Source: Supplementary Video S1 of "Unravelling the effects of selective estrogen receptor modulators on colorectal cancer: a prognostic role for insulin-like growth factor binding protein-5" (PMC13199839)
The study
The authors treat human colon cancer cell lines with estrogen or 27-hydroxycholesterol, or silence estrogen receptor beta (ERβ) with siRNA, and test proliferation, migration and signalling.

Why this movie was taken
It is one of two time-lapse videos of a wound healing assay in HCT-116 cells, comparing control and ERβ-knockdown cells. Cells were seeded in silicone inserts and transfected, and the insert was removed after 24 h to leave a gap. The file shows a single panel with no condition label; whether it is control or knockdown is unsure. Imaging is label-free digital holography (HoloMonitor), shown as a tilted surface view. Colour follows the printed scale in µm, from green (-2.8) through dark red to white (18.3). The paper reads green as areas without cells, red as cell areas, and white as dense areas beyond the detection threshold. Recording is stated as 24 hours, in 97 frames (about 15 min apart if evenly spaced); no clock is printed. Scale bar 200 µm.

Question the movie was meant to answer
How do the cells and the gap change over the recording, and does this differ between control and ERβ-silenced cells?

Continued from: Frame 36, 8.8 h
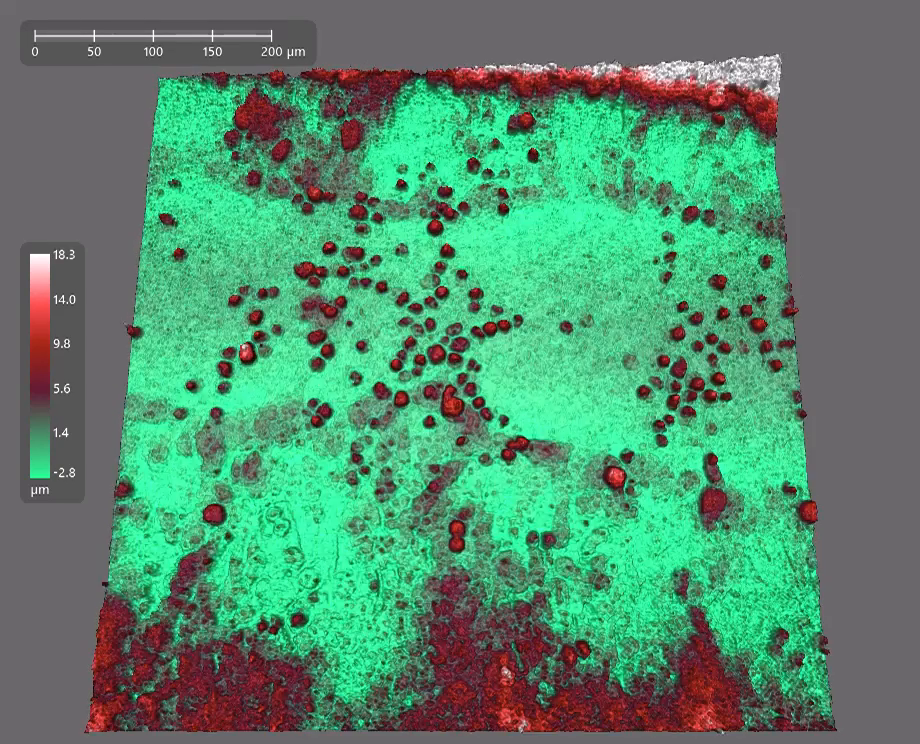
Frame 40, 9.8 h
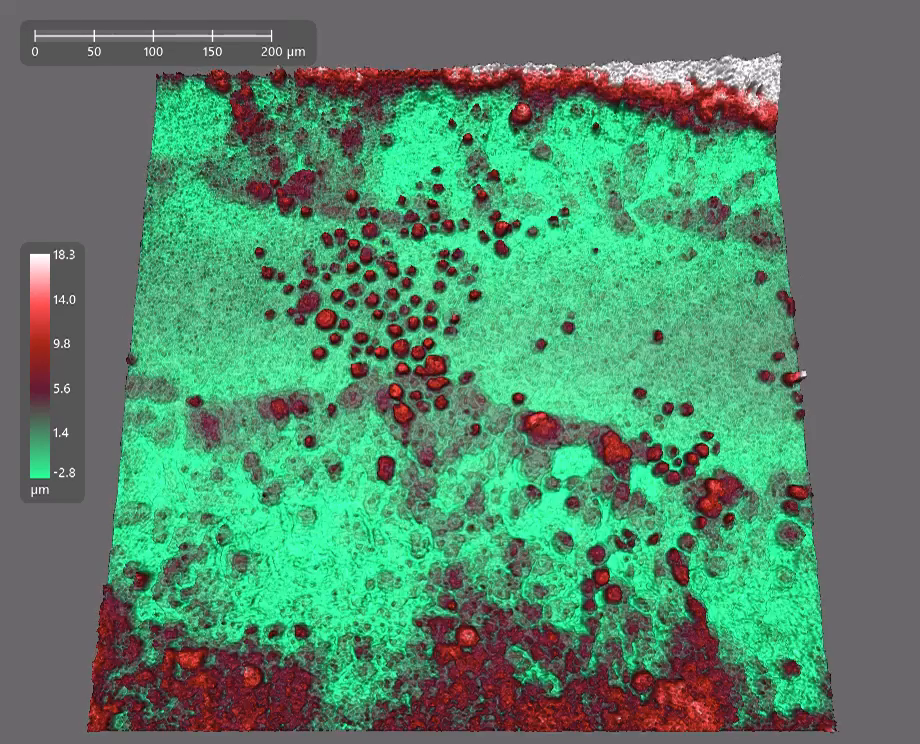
The two sheets are closing the gap as broad, thin monolayers rather than as thick fronts. The near margin is now an almost continuous low band of flattened cells, about 20 µm farther into the gap, and the far margin gains slightly less. Cell-like outlines behind both suggest followers stay joined while border cells spread on new adhesions; low height readings there probably misreport flat cells as bare ground. The dense near mass hardly advances.

Near the leaders, the two similar round bodies flatten in place by 9.0 h, which strengthens a respreading daughter pair without proving division. A tall round cell on the near margin becomes bilobed at 9.0 h, then broad and irregular. That could be division or a cell landing and spreading. Rounded bodies also rise on the dense mass, possibly mitotic.

The hooked clump loses its recognisable shape by 9.5 h, so my case for lasting attachment weakens. Small bodies keep drifting into a dense group, while others collect along the near margin.

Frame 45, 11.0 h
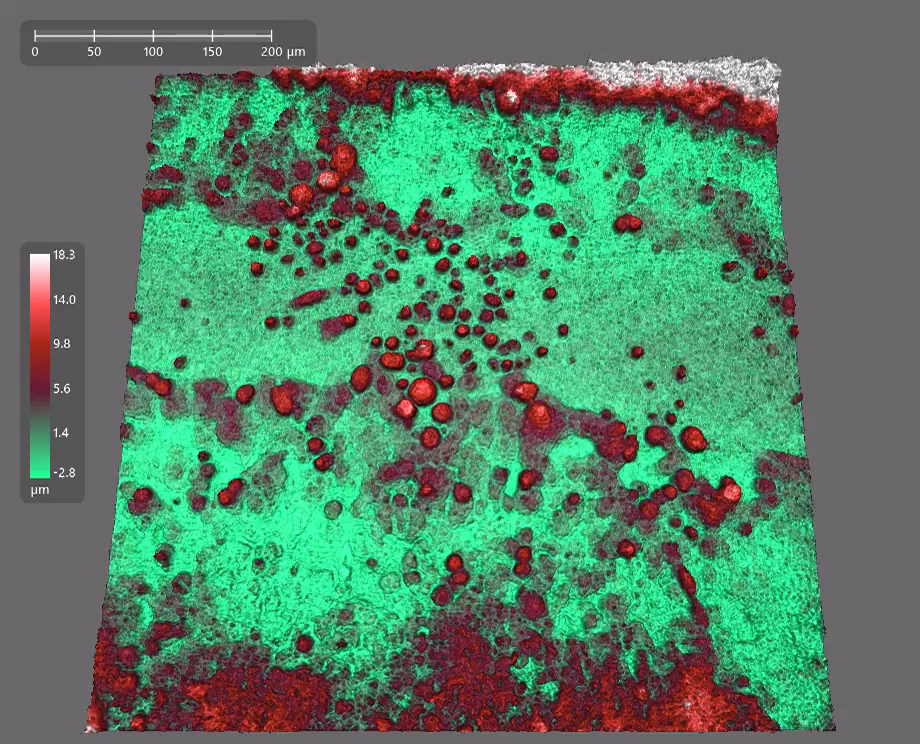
The two thin sheets keep closing the gap slowly, and some cells lying within it now prove to be attached and probably alive. The near margin gains roughly 10-20 µm, most clearly around the central projection, and the far margin gains about as much. The dense near mass hardly moves, so spreading border cells still carry the closure. Several border cells also show raised bodies, probably cell bodies catching up with their lamellae.

Two larger bodies in the gap, close to where the fixed clump spread earlier, hold their place throughout while the small ones regroup around them. One rounds up at 10.0 h, looks bilobed at 10.2 h, then flattens into an elongated cell by 11.0 h; its neighbour goes from tall and round to low and irregular. The bilobed stage could be division, but separated daughters are not visible.

Tall round bodies also appear on both margins. Near the far edge they persist from 10.5 h, possibly as mitotic cells; the large one at the near edge appears within 15 minutes and could have drifted in.

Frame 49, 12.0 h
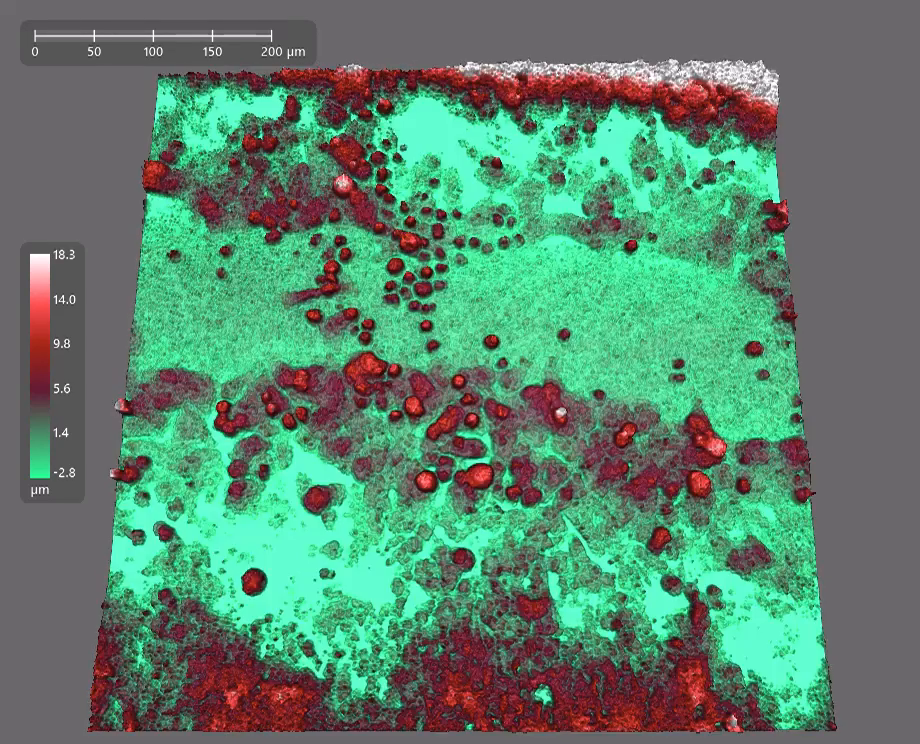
The two sheets keep closing the gap slowly, and the far one now gains more clearly. Its thin margin advances roughly 15-25 µm, while the near margin gains perhaps 10-20 µm toward one end and little at the centre. The near border becomes a fuller, more continuous band, probably as cell bodies move onto lamellae already laid down and loose cells settle. A clump joins it by 11.5 h and stays. Small openings behind this band may be real gaps between border cells, but the broad low patches at 12.0 h appear on both sides at once and probably reflect a baseline change, not cell loss.

Near the far edge, one tall round cell remains undivided after about 1.5 h, weakening my mitotic reading, while its neighbours lower into irregular shapes, suggesting spreading. The large body at the near edge disappears by 11.2 h, which favours drift. The two attached mid-gap cells stay low and in place as small bodies regroup around them.

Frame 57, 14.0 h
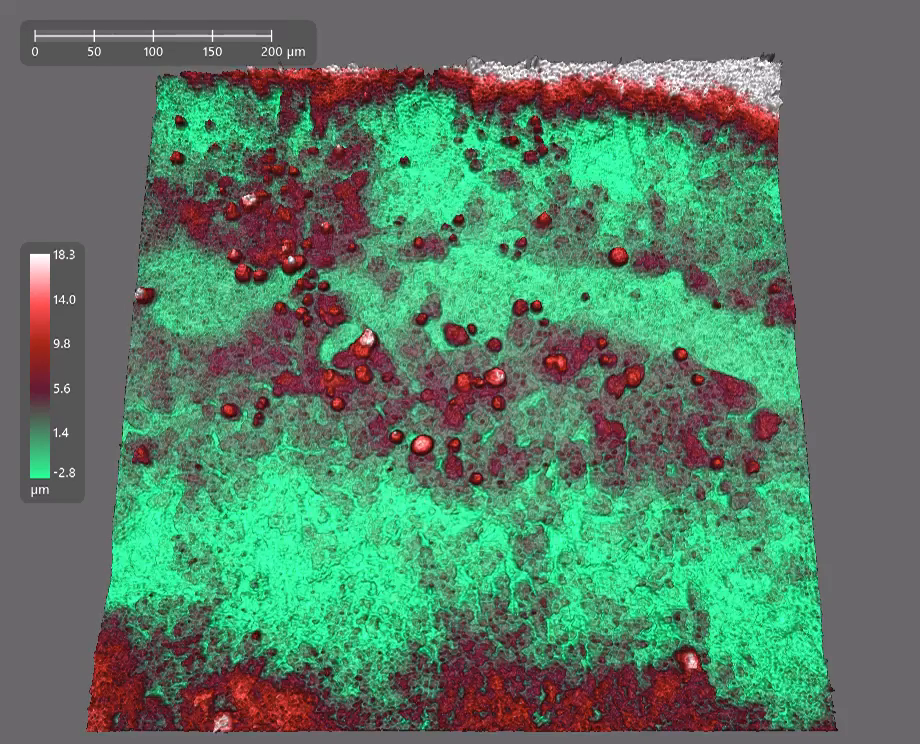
The two sheets have clearly sped up their approach, and the bare strip between them is now about half as wide. The near sheet contributes most, advancing roughly 35-55 µm in 2 h, against about 20-30 µm for the far one; this resumes the pace of the thin margin between 6 and 9 h. Its cells are now moving as well as spreading: one tall round cell within the near band travels steadily about 30 µm toward the gap, while the dense mass behind stays put. Followers are therefore probably being drawn along through intact junctions. Openings between border cells persist to about 13 h and then narrow to fine clefts, so they were real gaps; the broad low patches vanish by 12.2 h, confirming a baseline change.

On one flank, the near sheet reaches the attached mid-gap cells, which probably join its border and, with loose bodies, almost bridge the fronts. Stable contact between the sheets is unproven. The travelling round cell stays undivided for about 2 h, arguing against ordinary mitosis, and the small bodies thin out, their fate unclear.

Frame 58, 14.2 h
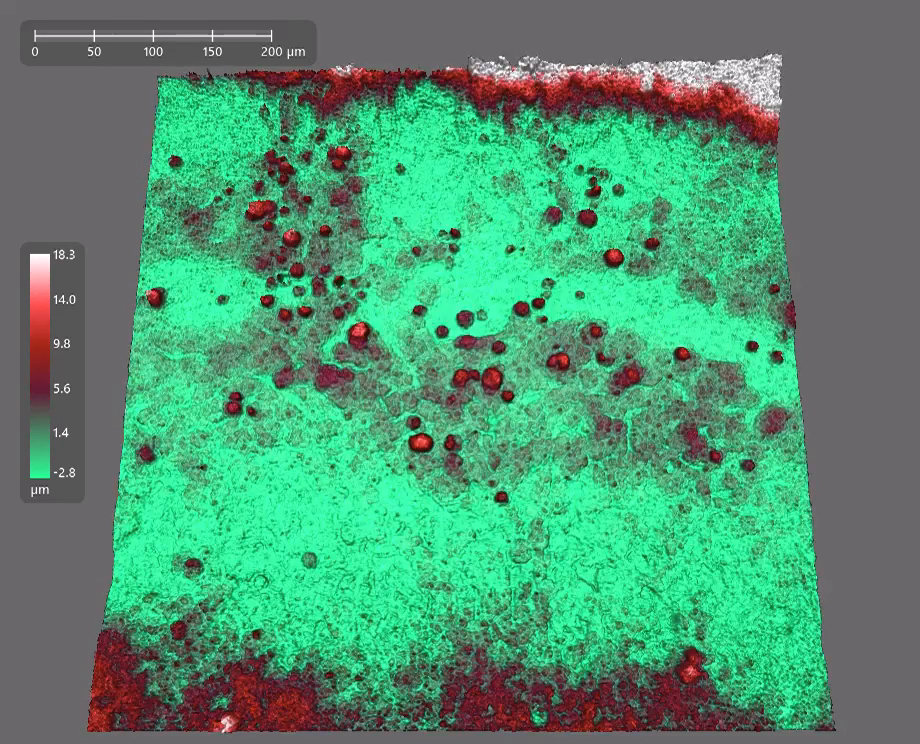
The two sheets probably keep their slow approach, but no clear gain can be read from these 15 minutes: the bare strip is about as wide as before. Readings fall over both sheets and the substrate together, and the tall, blocky ground on the far sheet's flank vanishes. Cells cannot thin across hundreds of µm that fast without moving their borders, so this fits a baseline shift and phase errors.

Several cells in the near sheet, including the tall round one that had been travelling, stay in place and undivided, arguing against wholesale detachment. On the bridging flank, the tall attached cell shifts less than about 10 µm, and low material and loose bodies still lie between the fronts, without proving a junction. Clefts still separate some near border cells just behind the margin, so their junctions are not continuous everywhere. The small bodies regroup among the far border cells, again too fast for crawling.

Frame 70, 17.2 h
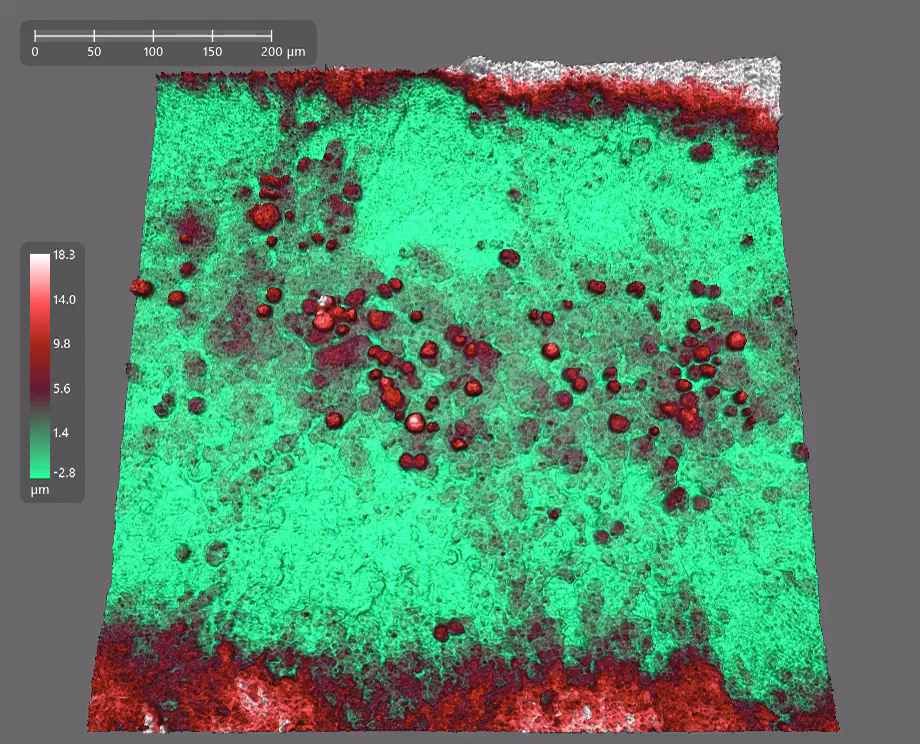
The two sheets have met across most of the gap, so the wound has largely closed in this view. The bare strip narrows on one flank by 14.8 h. By about 15.5-15.8 h it has given way to continuous low material with cell-like outlines, which persists to 17.2 h, making a transient baseline shift unlikely. In other epithelia, meeting lamellipodia stop advancing and build cadherin junctions. That is probably starting here, but junctions are not visible, and fine clefts still separate some cells. A smooth pocket beside the far thick border lies behind ground that the far margin had already crossed, and cell-like outlines stood within it between 11 and 14 h. It is therefore more probably part of the sheet, with cells too flat or too low in phase to detect, than unclosed wound.

Rounded bodies become concentrated along the seam but keep rearranging, probably a mixture of trapped loose cells and cells rounding or being squeezed out of the sheet. The tall round cell in the near sheet barely moves and stays undivided for another 3 h, which points to arrest, dying or a loosely seated cell rather than normal mitosis. The dense near mass reads higher without a matching advance, so crowding there is uncertain.

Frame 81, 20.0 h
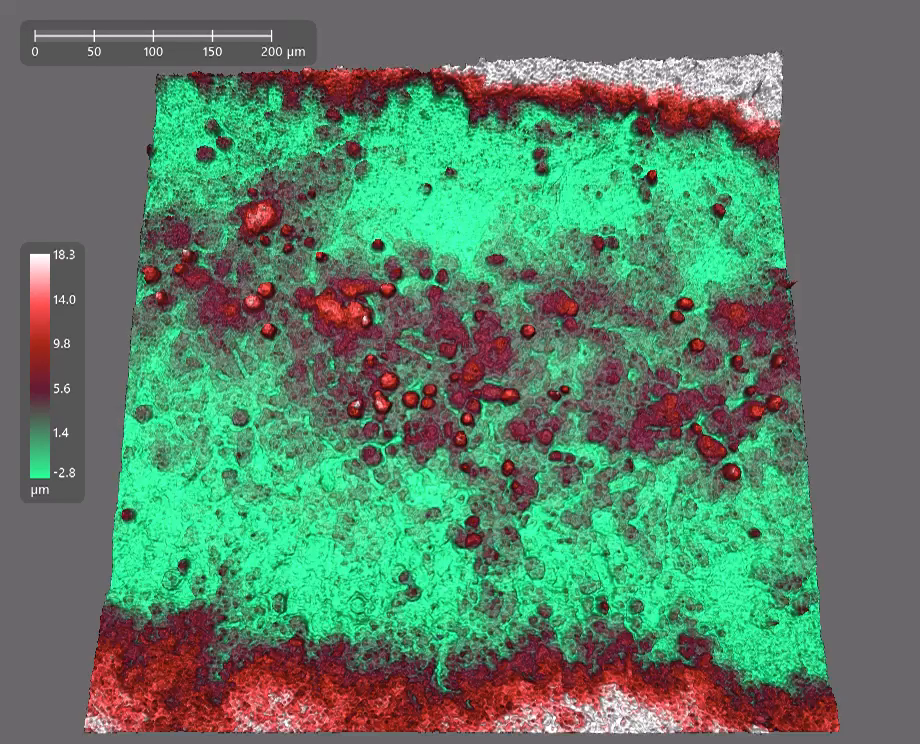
Cells along the seam are starting to pack, most clearly in one patch on the bridging side. From about 18.5 h separate raised cells in the former gap become multicellular patches; that patch rises to about 5-6 µm above neighbouring seam cells by 19.5-20.0 h. Arriving cells are probably crowding together and regaining height as forward spreading stops, perhaps strengthening cadherin contacts. The apparent thickening along the rest of the seam at 20.0 h is less certain, because the neighbouring cells and both dense masses read higher together, as in a baseline shift. Two raised clumps on the bridging flank hold their places and broaden, by cell contraction, capture of loose cells or division.

Fine clefts still divide seam cells, and the smooth pocket inside the far sheet keeps hiding any cells there. Smooth blank areas at 19.0 h vanish by 19.5 h, too fast for cell loss and regrowth, so they are phase errors. The tall near-sheet cell keeps its place to about 18.8 h, then gives way at the same spot to a lower, irregular patch by 19.0-19.5 h, so it may have flattened or been joined by neighbours; its fate is unknown. Paired round bodies appear around 19.0-19.5 h, but division is unproven.

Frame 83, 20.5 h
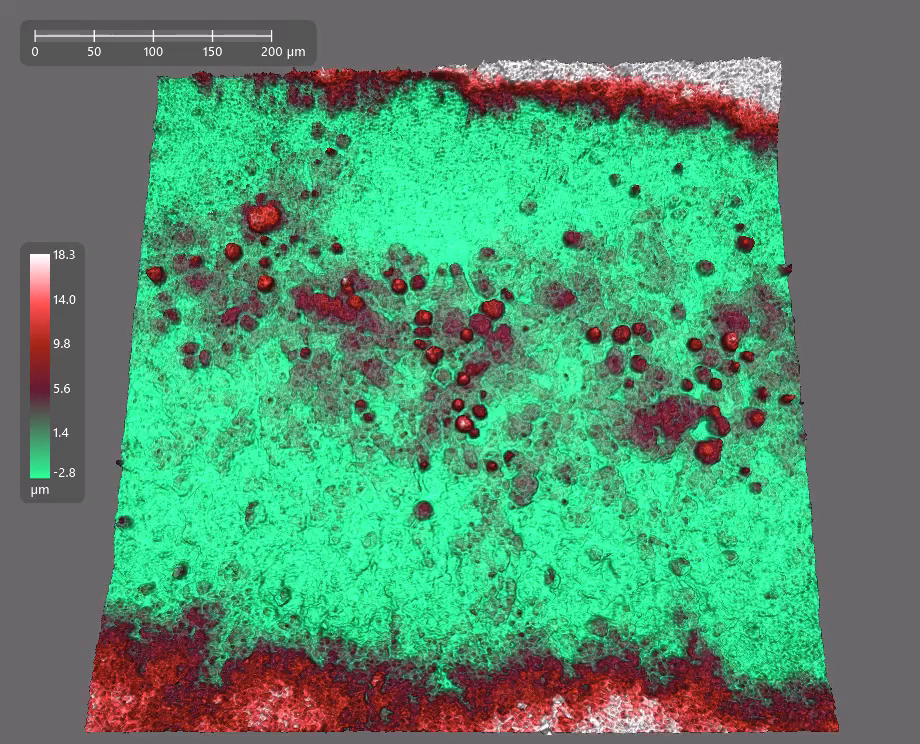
The joined sheets probably stay in place, and their seam is not coming apart. Most raised seam patches sink within the first 15 minutes, as does low material across both thin sheets. Cells cannot flatten over hundreds of µm that fast without moving their borders, so this mainly reflects a baseline shift. Faint cell-like outlines still bridge the former gap.

Local height that survives the shift is better evidence of packing. The bridging-side patch still stands about 4 µm above its neighbours at 20.5 h, somewhat less than before, and a middle patch keeps about 3 µm. One anchored clump on the bridging flank holds its place, and a multicellular patch on the opposite flank stands out with a sharper outline by 20.5 h. Beside it, an elongated body becomes rounder in place, with a curved neighbour and a small low pocket between them; the cell is probably contracting or rounding, without evident division. Other round bodies regroup along the seam within 15 minutes, as loose cells would.

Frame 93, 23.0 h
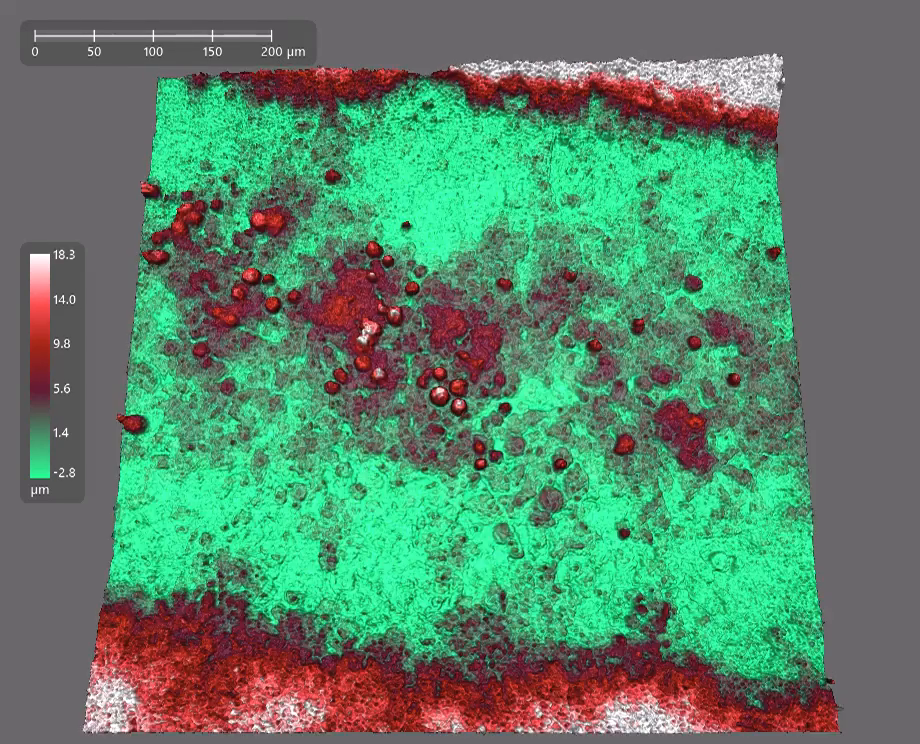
The cells along the seam are now packing into two raised patches near its middle. From about 21.2 h both rise relative to neighbouring seam cells, from roughly 2-3 µm to about 5 µm above them by 22.2 h, and they stay raised through the strong baseline swing at that time, so this thickening is probably real. The extra height at 23.0 h is shared by neighbouring seam cells and the dense near mass, so it mainly reflects the baseline. Arrested forward motion, contraction and division could all contribute, and loose bodies settling on top would add height. Off-scale round cells beside the patches could be mitotic or extruded, but they keep rearranging and show no proven division.

The patch on the opposite flank loosens, then becomes compact again by 22.0 h. The tall rounded body beside it holds its place until 21.2 h, lengthens by 21.5 h and can no longer be separated by 22.0 h, so it probably flattened or joined the patch without visible division. The bridging-flank clump stays anchored as round bodies gather nearby.

The smooth pocket persists. At 22.2 h it reads as blank as much of the rest of both thin sheets, as expected if it holds very flat cells. The dense near mass hardly advances.

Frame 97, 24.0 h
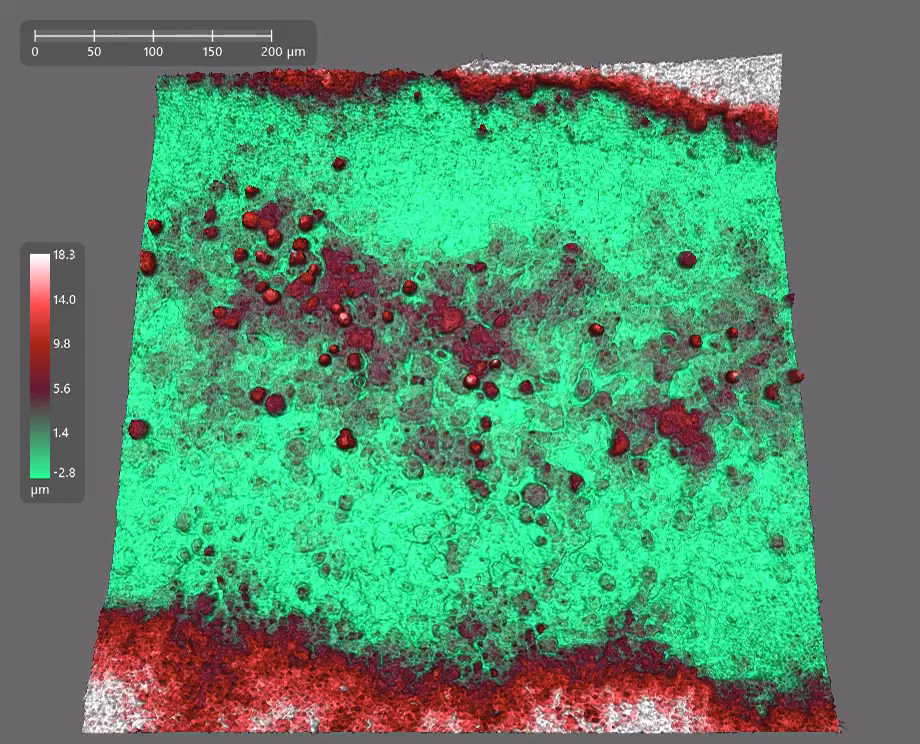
The joined sheets end the recording in a slow, settled state, with little further closure. Along the seam, the opposite-flank patch and its neighbouring rounded cell hold their places all hour, as attached, packed cells would, and the patch gains about 2 µm over neighbouring seam cells. The two middle patches also stay put and keep standing roughly 4 µm above their neighbours; their apparent sinking after 23.0 h is shared by those neighbours and is mainly baseline. Lasting packing is therefore better supported than continued thickening there.

Many round bodies leave the middle of the seam and gather on the bridging flank from 23.5 h, too fast for crawling, so they are mostly loose or weakly held. A bilobed body there at 23.2 h precedes a separate pair at 23.5 h, but several round bodies were already present, so division is unproven.

Clefts persist, and the smooth pocket within the far sheet stays unreadable, so complete coverage cannot be confirmed. The dense masses have barely advanced; thin sheets did most of the closing. Without a condition label or comparison, this cannot show what ERβ contributes.

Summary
HCT-116 cells close the gap as two cohesive sheets. Border cells probably flatten, extend lamellipodia and grip the substrate, while junctions, not visible here, would draw followers along. At 0.0 h one compact front faces mostly bare substrate with scattered round bodies. A low rim spreads from about 2 h, the opposite front enters by 2.8 h, and by 5.2-5.8 h a very thin sheet with its own leading edge runs well ahead of the thick mass. This thin margin is the true front: it advances about 25 µm per hour from 5.8 to 8.8 h, slows, then gains another 35-55 µm on the near side between 12 and 14 h, while the thick masses barely move. Some attached cells within the gap spread and probably join the sheet. By 15.5-17.2 h the margins meet across most of the view. Multicellular patches then stand several µm above their neighbours along the seam to 24 h, suggesting packing. Clefts, and a pocket within the far sheet where cells cannot be read, leave complete coverage unproven. Division probably contributes, but no division was proven. Baseline shifts make many height changes unreliable.

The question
The movie answers the question partly. It shows how this sheet closes: compact edge at 0.0 h, thin sheets ahead of both thick borders at 5.8 h, nearly continuous thin margins at 8.8 h, a narrow remaining strip at 14.2 h, apparent contact across most of the gap by 15.5-17.2 h, and a patchy seam at 24.0 h. Counting low signal as cell-free would underestimate closure, because cell-like outlines lie within it, but exact coverage is uncertain. The comparison is not answered: one unlabelled panel cannot show whether ERβ silencing changes migration, proliferation or both. The companion recordings are unlabelled too. Two of them close several hours later, but their gaps are wider in view at the start and their near margins advance at a similar pace, roughly 20 µm per hour, so time of contact alone would mislead. Labels, replicates, matched starting widths and confirmed knockdown are needed.

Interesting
First, thin margins advance while the thick masses behind barely move. Spreading may dominate closure, with limited supply from crowded cells. I am moderately confident, since phase errors could distort the thick-thin boundary. Nuclear tracking with an actin reporter, with and without a proliferation block, would separate spreading, migration and division.

Second, a tall round cell in the near sheet stays undivided for about seven hours, from about 11.5-12 to 18.8 h, and travels about 30 µm before 14 h; a lower, irregular patch then takes its place. It could be arrested in mitosis, dying or loosely carried. Its persistence is fairly clear, its cause unknown. Histone and caspase reporters would distinguish these.

Third, some attached cells within the gap round, flatten and probably merge with the advancing sheet, so stragglers may help bridge the wound. I am moderately confident that they are alive, less so that they join. Mixed labelling with an E-cadherin reporter would test this, as would washing loose cells away before imaging.

